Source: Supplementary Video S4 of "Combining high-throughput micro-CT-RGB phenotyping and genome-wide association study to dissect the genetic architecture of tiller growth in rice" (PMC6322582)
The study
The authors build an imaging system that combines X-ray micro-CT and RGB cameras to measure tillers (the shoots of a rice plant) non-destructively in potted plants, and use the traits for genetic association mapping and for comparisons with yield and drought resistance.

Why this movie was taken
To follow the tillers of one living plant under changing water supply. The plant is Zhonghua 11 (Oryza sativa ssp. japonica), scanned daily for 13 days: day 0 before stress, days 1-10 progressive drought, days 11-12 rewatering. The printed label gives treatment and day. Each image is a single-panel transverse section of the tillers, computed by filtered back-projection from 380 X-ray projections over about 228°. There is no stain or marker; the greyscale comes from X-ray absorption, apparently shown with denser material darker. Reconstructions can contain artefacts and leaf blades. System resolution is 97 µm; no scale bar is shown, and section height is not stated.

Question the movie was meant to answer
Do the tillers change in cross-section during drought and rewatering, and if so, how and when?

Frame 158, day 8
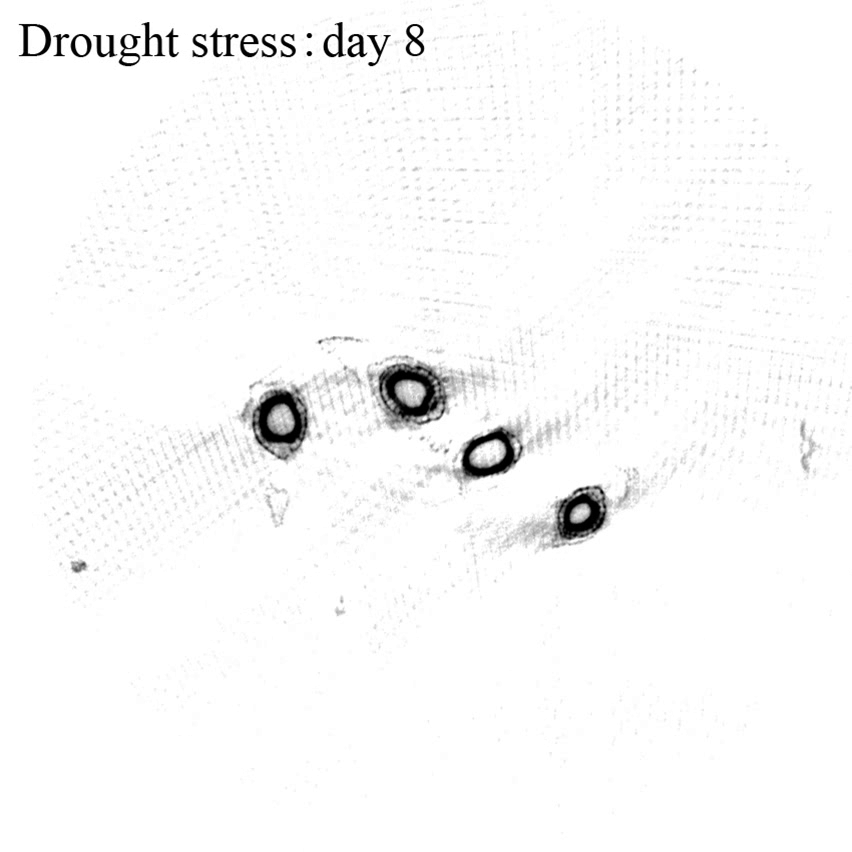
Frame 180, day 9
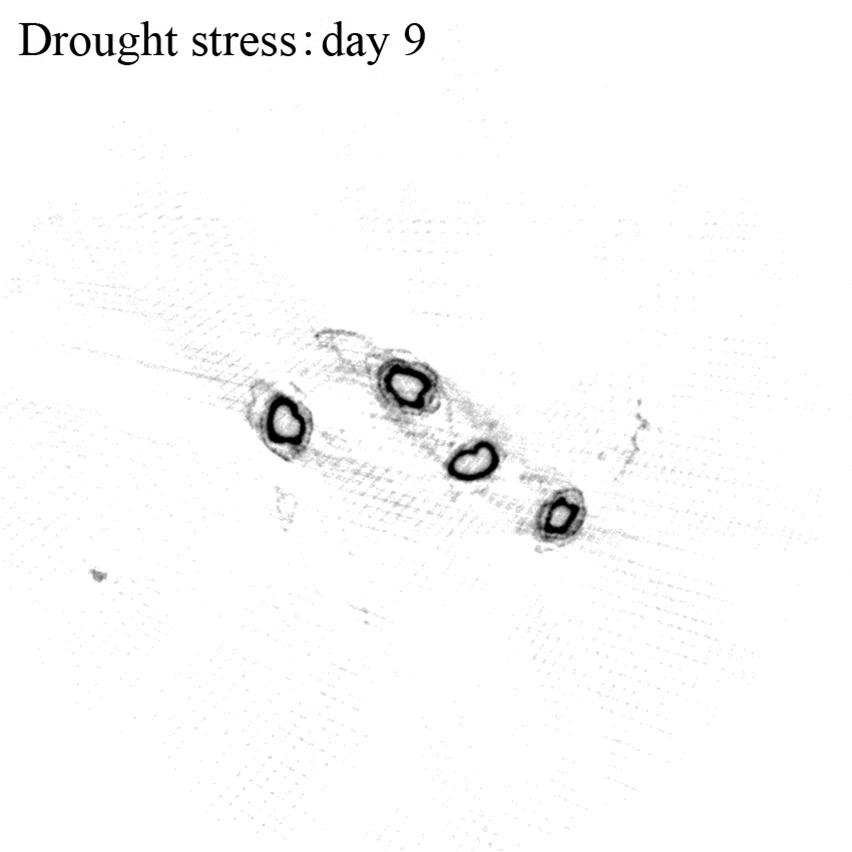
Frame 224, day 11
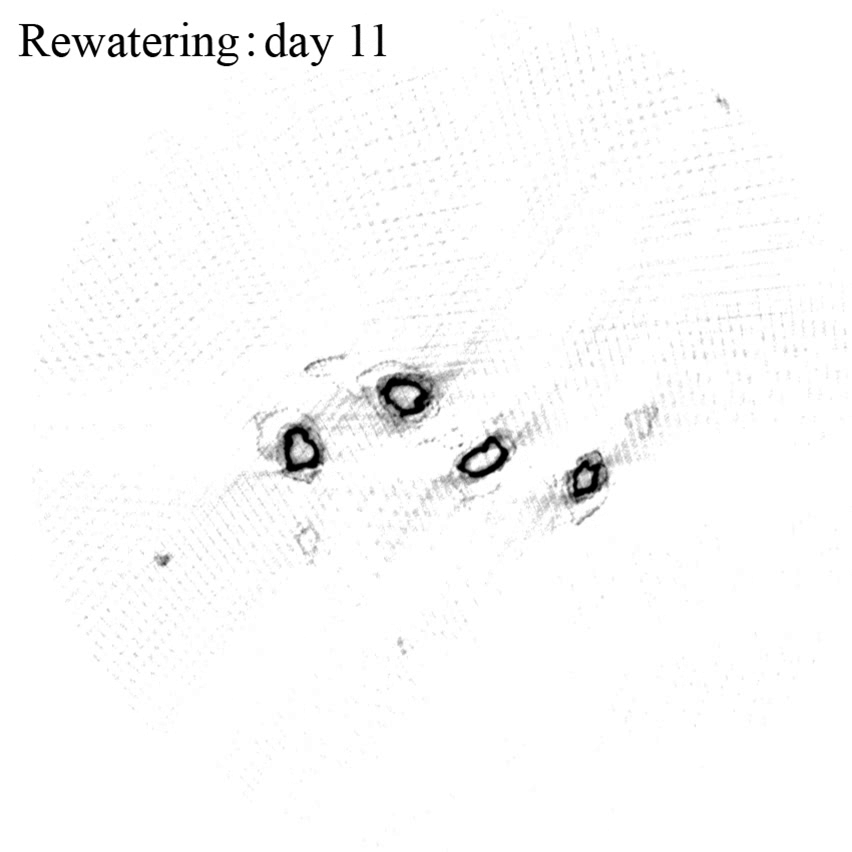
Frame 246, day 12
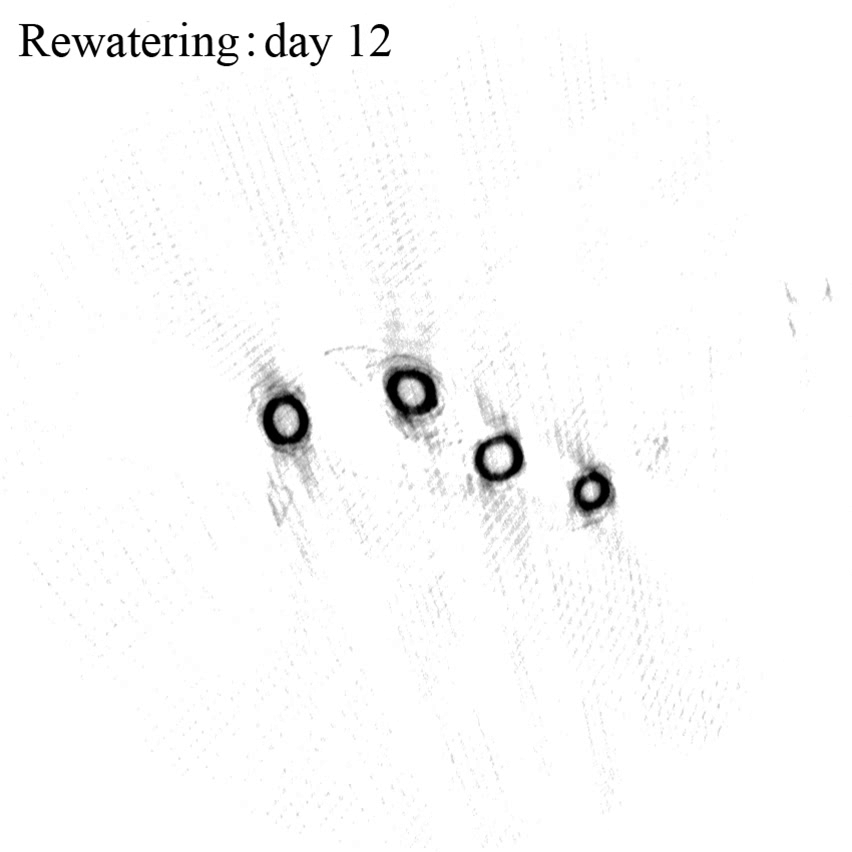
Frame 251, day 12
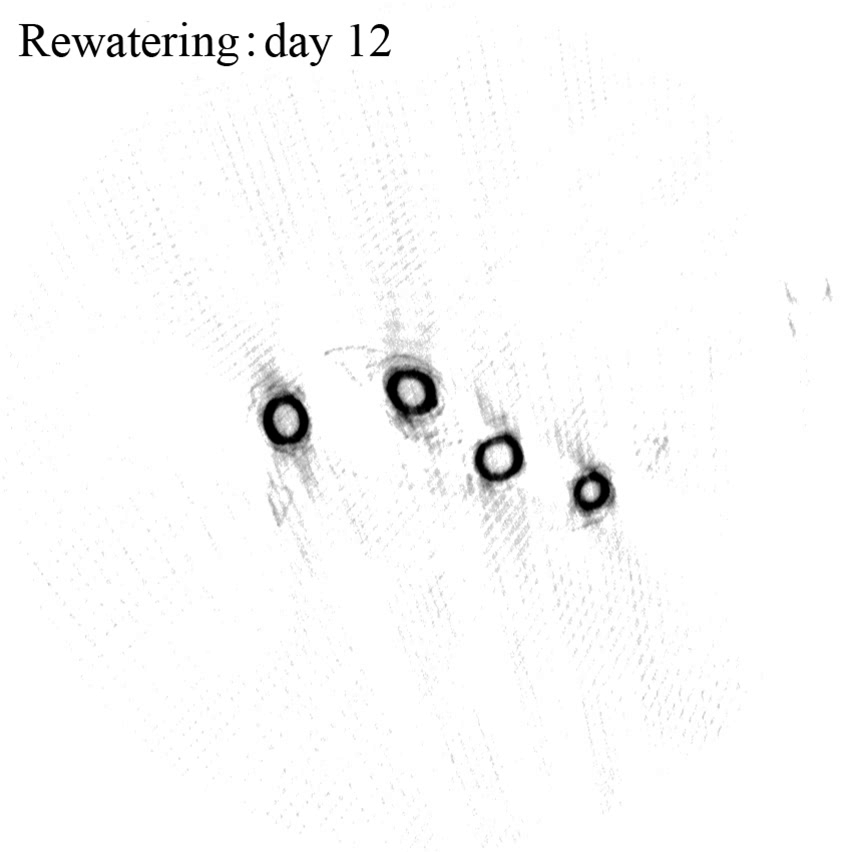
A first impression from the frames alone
Culms stay collapsed at the first rewatering scan, then reinflate by the next. Seen in frames: on day 11, already labelled rewatering, the culms are as closed in as or more so than on day 10; by day 12 all four are thick-walled and nearly round. The four recover within the same interval despite different fold shapes. Inference: recovery may wait on a shared step, such as root uptake or restored xylem supply, and then proceed fast. The trivial reading is that the day 11 scan was taken before or very soon after water was given.

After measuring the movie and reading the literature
Rice stems stay caved-in, then re-round within a day
In one droughted rice plant, all four stems were still caved in at the scan labelled first day of rewatering and all four were round at the next scan, but no watering times are available and the day labels in the paper disagree, so a real delay is not shown.

The claimed delay could not be tested. The paper passages and figures read give no hour of watering or scanning, the design figure on Dryad was not available, and there is one plant and one rewatering. All 3 other movies were opened and none shows drought in the frames viewed.

What is seen is firm. The movie holds 13 scans. On the scan labelled day 11, first of rewatering, 4 of 4 culms are still folded inward, with the same folds as on day 10: each outline matches itself at 0.83-0.98 and other culms at 0.52 or less. On day 12, 4 of 4 are round: fold amplitude falls from 0.07-0.13 to 0.02-0.03, the pre-collapse level, and cavities grow by 23-52% at every one of 15 threshold and smoothing settings. The weakest case is culm 2, whose cavity varies 15% from day to day.

"More closed than day 10" holds only in part. Culms 1 and 4 have smaller cavities at every setting, culm 4 by little more than or less than its daily scatter; culms 2 and 3 depend on threshold, and fold amplitude rises only in culm 4. Wall area is level.

Recovery is of the inner core. Total dark area on day 12 is 42-61% of day 0. The spoked outer layers, which resemble the sheath in Fig. 12, do not return to the eye, though two direct sheath measures were inconclusive. The paper's "completely recover" is therefore too broad.

The labels are also in doubt. Fig. 11F, marked day 10, is the movie's day 9 image, while Fig. 11G matches the movie's day 12 after a 14.5 degree turn. One of the two, figure or movie, is wrong about which scan is the last of the drought, and a reading that rests on the day 11 label inherits that doubt.

The simplest explanation, inferred, is that the day 11 scan preceded effective rehydration, by timing or by label. Culms on one root system should recover together, so synchrony does not indicate a gate. Recovery within a day is ordinary: Monophyllaea hypocotyls, the nearest case I opened, swell about ten times faster than they shrink. Xylem refilling need not be invoked. What remains new is a CT record of hollow rice culms folding and re-rounding in one plant. Watering and scan logs, then scans every 30-60 minutes, would decide.

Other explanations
(1) True lag of many hours after watering, set by a shared step: about 10%. For: the label and synchrony in 4 of 4. Against: synchrony follows from any shared supply; daily scans cannot separate lag from steady swelling begun after the scan; water potential, uptake and xylem were not measured. Xylem refilling is not required: wheat water potential recovers while root emboli persist.
(2) Day labels are wrong by a scan: about 12%. For: Fig. 11F, labelled day 10, matches the movie's day 9, not its day 10. Fitting the four culm positions with rotation free gives rms 2.1 px for day 9 and 4.1 for day 10, with rotation 2.2 and 7.9 degrees and scale 0.492 (Fig. 11G to movie day 12 gives 0.493) and 0.523; without rotation, rms is 3.5 and 14.3. Folds and the debris chain at right also match day 9 by eye. Fig. 11G is the movie's day 12 turned about 14.5 degrees (rms 0.5) and Fig. 11E its day 0 (rms 1.9). Against: one constant shift cannot fit both F and G; a wrong panel in the figure is equally possible.
(3) Partial wetting on day 11 that only stopped drying: about 6%. For: level wall area. Against: shrinkage was already slowing.
(4) Section, tilt, scaling or streak artefact for the day 11 to 12 change: about 2%. For: culm axis turns 13.4, 5.7, 13.2 degrees; section height is not stated for this movie. Against: all 15 settings agree and cavities return to their day 8 sizes. It may explain the small day 10 to 11 changes.

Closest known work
Nearest: PMC5792897 (passages opened): intact Monophyllaea hypocotyls shrink by a median 55% and recover 99.7% (median; four of five plants completely) in a 1-day rehydration, from base upward. Same: rapid reversible shrinkage in a living shoot. Differs: other species, solid hypocotyl, images every 5 min, no hollow folding. Source PMC6322582 (passages and Figs 11, 12 opened): same plant, collapse and recovery reported without day 11. PMC11638109 (passages opened): wheat water potential recovers after re-saturation without root embolism refilling; roots, no culm shape. PMC13467730 (passages opened): quinoa water potentials restored by 24 h; no stem shape. PMC13181395 (abstract only, not opened): soybean fine roots shrink over 50%, and cortex death does not prevent plant rehydration. Left as new: daily CT images of hollow rice culms folding and re-rounding, in one plant; not found elsewhere in my searches.

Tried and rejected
Frames as repeats: rejected, one held image per day. Whole-tiller outline as measure of folding: rejected, sheath merges with wall until day 8. Threshold 60 on day 3 broke up two culms. In my first version I said the change holds at thresholds 60 and 100 for the cavity; those settings varied only the wall, so I ran a cavity sweep, which upheld it. Sheath absorption outside the core: streak-dominated; median darkness 5-12 px outside the inner ring: no clear loss from day 7 to 12, so the sheath claim rests on the eye and on total dark area. Outline correlation alone was a weak fold test (day 11 to 12 still 0.87 in culm 4), so a different-culm null and ellipse removal were added. Repeated day 10 image posing as day 11: rejected, positions and streaks differ. Further closure in all four culms: not upheld. A check gave no output and was rerun as a check.

